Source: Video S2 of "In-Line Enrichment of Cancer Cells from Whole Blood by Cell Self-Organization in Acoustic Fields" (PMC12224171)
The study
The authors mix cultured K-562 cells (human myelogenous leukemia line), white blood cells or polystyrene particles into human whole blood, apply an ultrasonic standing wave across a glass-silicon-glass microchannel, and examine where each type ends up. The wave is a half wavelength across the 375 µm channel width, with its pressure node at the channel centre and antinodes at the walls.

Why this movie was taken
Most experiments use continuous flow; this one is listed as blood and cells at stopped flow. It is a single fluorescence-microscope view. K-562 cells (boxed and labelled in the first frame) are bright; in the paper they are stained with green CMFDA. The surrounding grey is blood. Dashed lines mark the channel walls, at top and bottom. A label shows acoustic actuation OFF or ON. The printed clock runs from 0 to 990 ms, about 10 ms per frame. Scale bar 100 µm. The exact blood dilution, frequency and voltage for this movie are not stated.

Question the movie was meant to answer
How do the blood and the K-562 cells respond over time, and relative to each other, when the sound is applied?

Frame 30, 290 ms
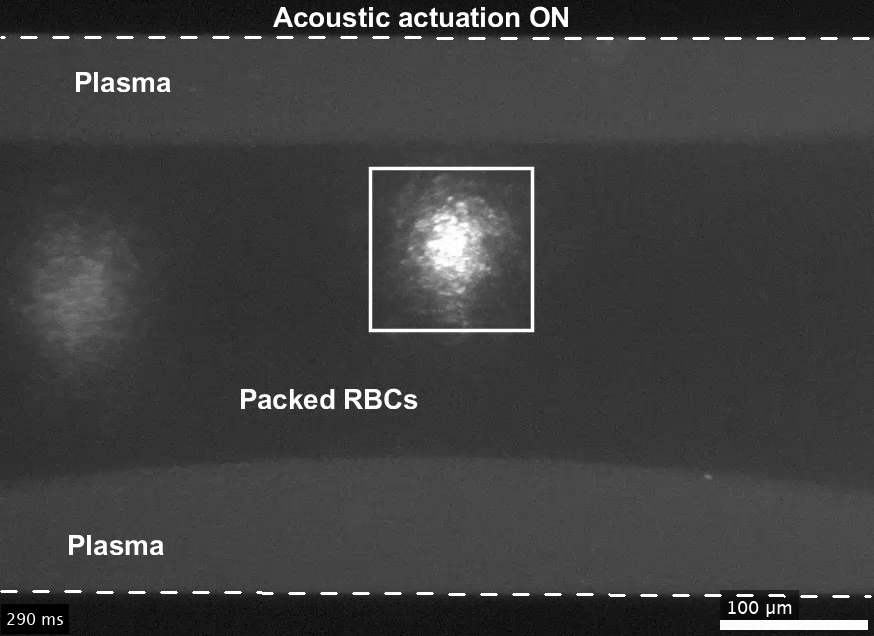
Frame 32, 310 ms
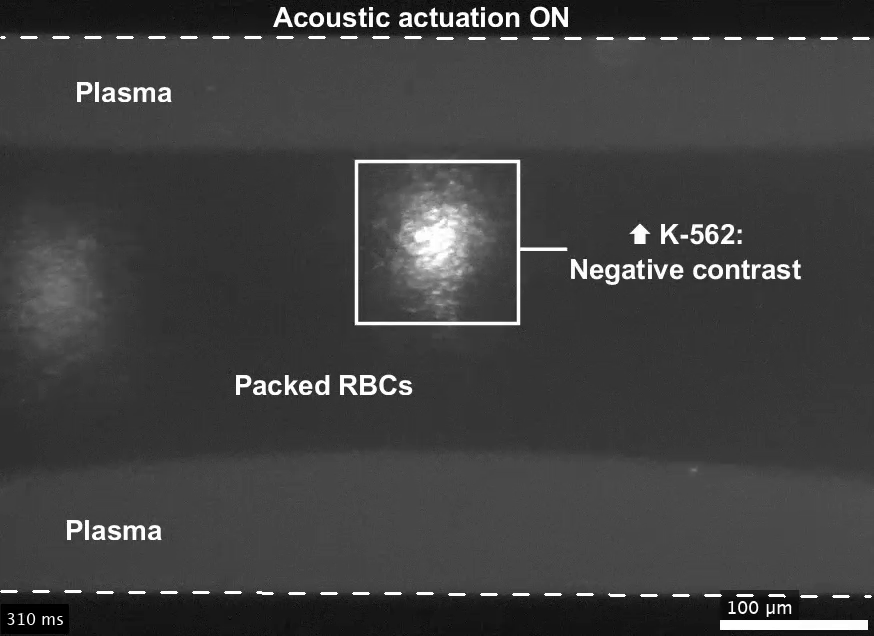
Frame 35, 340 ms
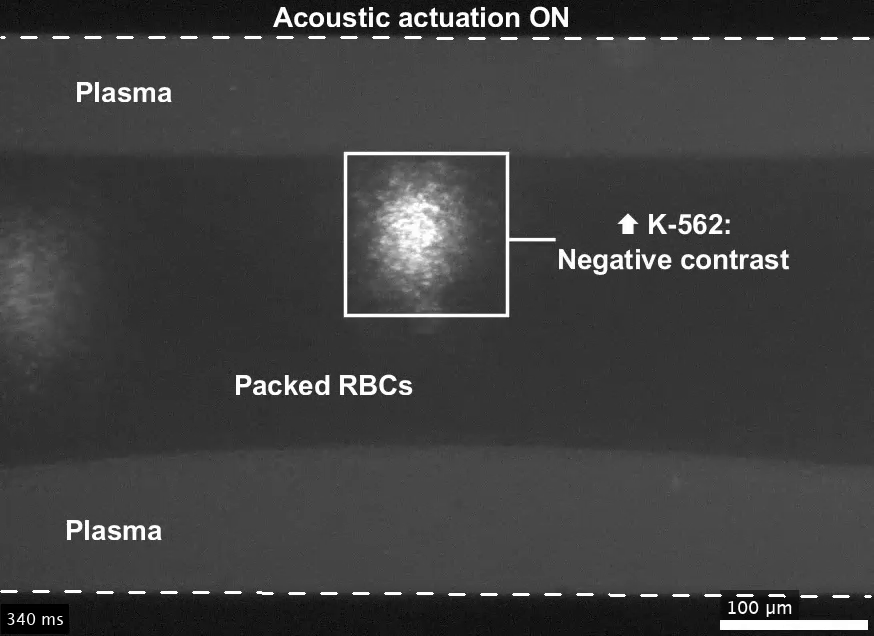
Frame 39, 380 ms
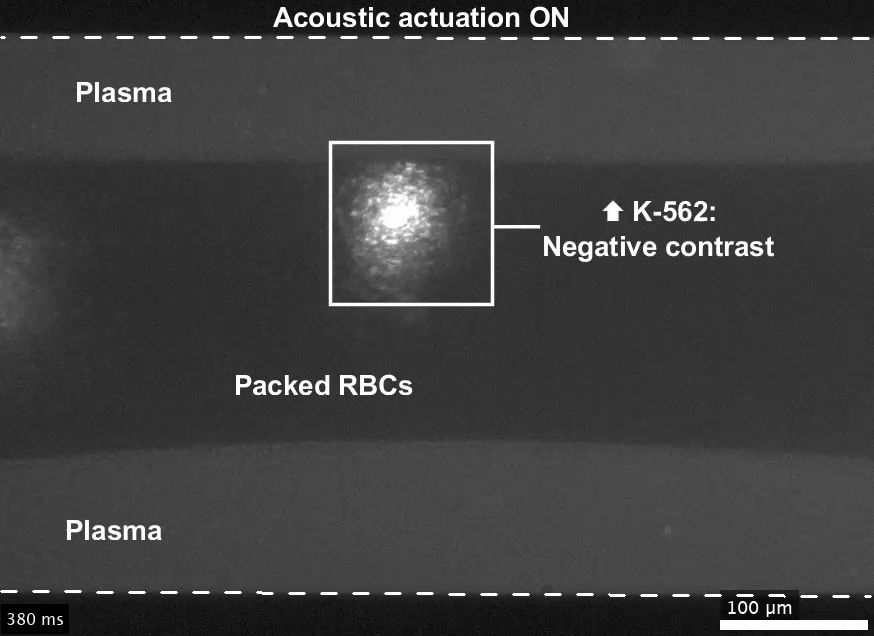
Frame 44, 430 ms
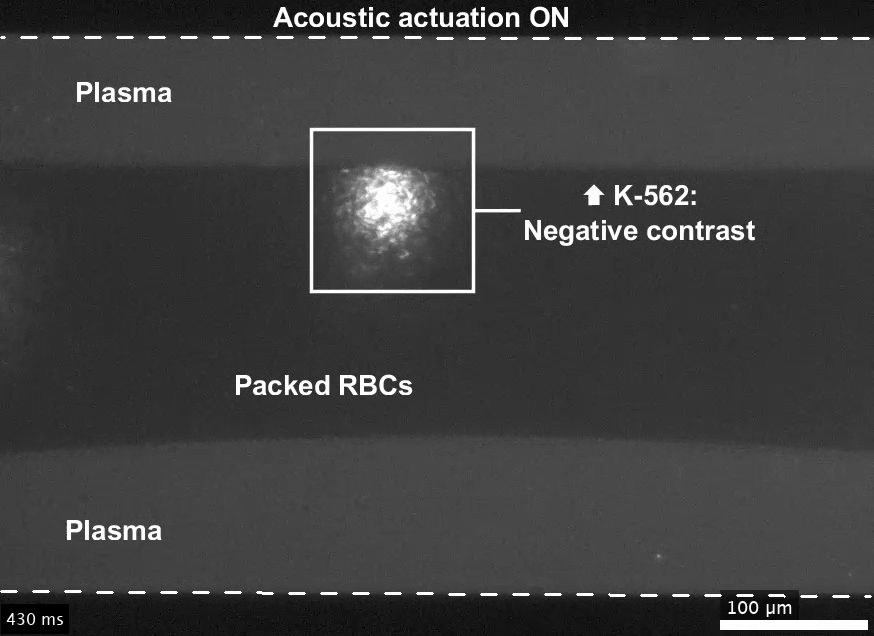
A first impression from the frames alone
A K-562 cell reverses, crosses the packing red cells and stops at their boundary. Seen: after stalling about 45–50 µm from the midline, the cell moves outward at 0.1–0.2 mm/s while the nearby core edge still moves inward. It emerges as a dome and keeps its crosswise place at the edge for roughly 350 ms while drifting lengthwise. Known: acoustic contrast depends on the surrounding medium. Inference: packed red cells act as a dense, stiff medium in which the larger K-562 cell becomes negative-contrast. Its slowing at the edge suggests a stable trap where the sign flips. The authors' labels state this mechanism, but the movie supports the outward half far better than the inward half.

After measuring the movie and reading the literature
Cancer cell moves outward through packing red cells
In an ultrasound field one leukaemia cell first moves inward with the blood, then turns round, travels outward while the visible red cells around it still move inward, and parks at the edge of the packed red cells, as the authors themselves report.

The cause cannot be settled from this movie: sound is never switched off with a cell at the edge, no cell returns from plasma, and no neutral tracer lies at the cell's depth. What is seen is motion, clear in one of two trackable cells.

With sound on, boxed cell A goes from 122 to 45.5 µm off the midline by frame 27 and then turns back. It moves outward at 227±9 µm/s over frames 30-38, slowing to 160 and 113 µm/s. The core edge beside it moves inward, from about 127 to 97 µm. A dome then shows beyond the edge, and the cell holds its crosswise place for about 450 ms to the end, while drifting lengthwise at 150 µm/s. The first reader's observation holds.

To ask whether blood flow carried it, I followed the speckle that red cells cast in its glow. In 28 of 28 frame pairs between frames 28 and 55 the cell slipped outward past that speckle, and every pair exceeded the null correlation. Over frames 28-45 the speckle went 17.5 µm inward and the cell about 34 µm outward. Visible red cells did not carry it.

One result counts against the simplest picture. Cell B slips upward in 20 of 20 pairs, including while crossing the marked midline, where a half-wave force should vanish. Either the node is displaced or flow at depth contributes, and such flow could add to A's travel. Speckle in the inward phase gave no verdict.

I still favour the authors' mechanism at about 75%: crowded red cells make the K-562 cell's contrast negative, and plasma makes it positive again. Another bright object sits at the opposite edge, the paper finds K-562 at both edges, and large polystyrene beads go to the centre of the same packed blood; edge bands are absent without sound. The stable trap and the role of adhesion remain untested.

The finding is in the source paper. The supplement describes this very event, and Theory and Discussion give the mechanism. Figures 1-5 show end states and no trajectory. Earlier work showed K562 reaching a zero-contrast point in solute gradients. Video S1 shows only the end state, in monocytes.

What remains is measurement: speeds, slip, and a tentative hint, from one cell, that reversal begins at roughly 66-72% of final packing.

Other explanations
1. Flow or streaming at the cell's depth carries it outward. For: cell B's steady upward slip through the midline (20 of 20 pairs); strong lengthwise drift; speckle samples only red cells between cell and camera. Against: an object at the lower edge, bands at both edges in Fig. 2B, and beads in the same set-up at the centre. About 15% as main cause; a contribution is likely.
2. Plasma squeezed from the packing core drags the cell. For: plasma must leave as red cells pack, and the cell slows as packing slows. Against: beads of 10 and 48 µm go inward. About 5% as sole cause.
3. Passive size exclusion. Against: same beads; lymphocytes also go to the edge. About 2%.
4. Adhesion to red cells. Cannot drive outward travel; could hold the cell at the edge; untested here.
5. Optical shift of the glow's centre. Could bias the last micrometres at the edge, but about 35 µm of travel occurs under blood and ends in a directly visible dome. About 3%.

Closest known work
Nearest: PMC12224171 (opened, source): same movie, event and mechanism. What is left as new is only measurement: speeds, slip against local red cells, timing relative to core width, and cell B's unexplained crossing.
PMC7615610 (opened, passages): stop-flow isoacoustic focusing of K562 and neutrophils, including cells first following their fluid and then going to the zero-contrast point; solute gradient, about 10 s.
PMC4873643 (opened, passages): zero-contrast position reached from wall or centre; solute gradient.
PMC11021555 (opened, passages): whole blood with iodixanol keeps mononuclear cells off the packed red cells; needs added medium.
PMC5719459 (search abstract only): buffer tuning to separate mononuclear from red cells.

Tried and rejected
- Texture tracking in the dark core away from the glow returned zero motion even while the blood packed; it locks onto a static or compression pattern and is uninformative.
- Speckle in the first inward jump (frames 15-20): slip -289±406 µm/s, 2 of 5 pairs upward, so no verdict on whether A outran the red cells when its contrast is labelled positive. Frames 20-23: 71±91 µm/s, no verdict.
- First edge traces were disturbed by labels; replaced. My earlier core-width estimate at reversal, 210-235 µm (72-80%), came from those traces and is corrected to 252-230 µm (66-72%).
- Cell B: from 30 µm below to about 19 µm above the midline by frame 33, dimming and spreading; leaves the field, with fits clipped from about frame 35. Not counted as a repeat, and counted against a simple node-at-midline picture.
- Lower-edge object: size suggests a cluster or defocus; its arrival cannot be separated from lengthwise drift.

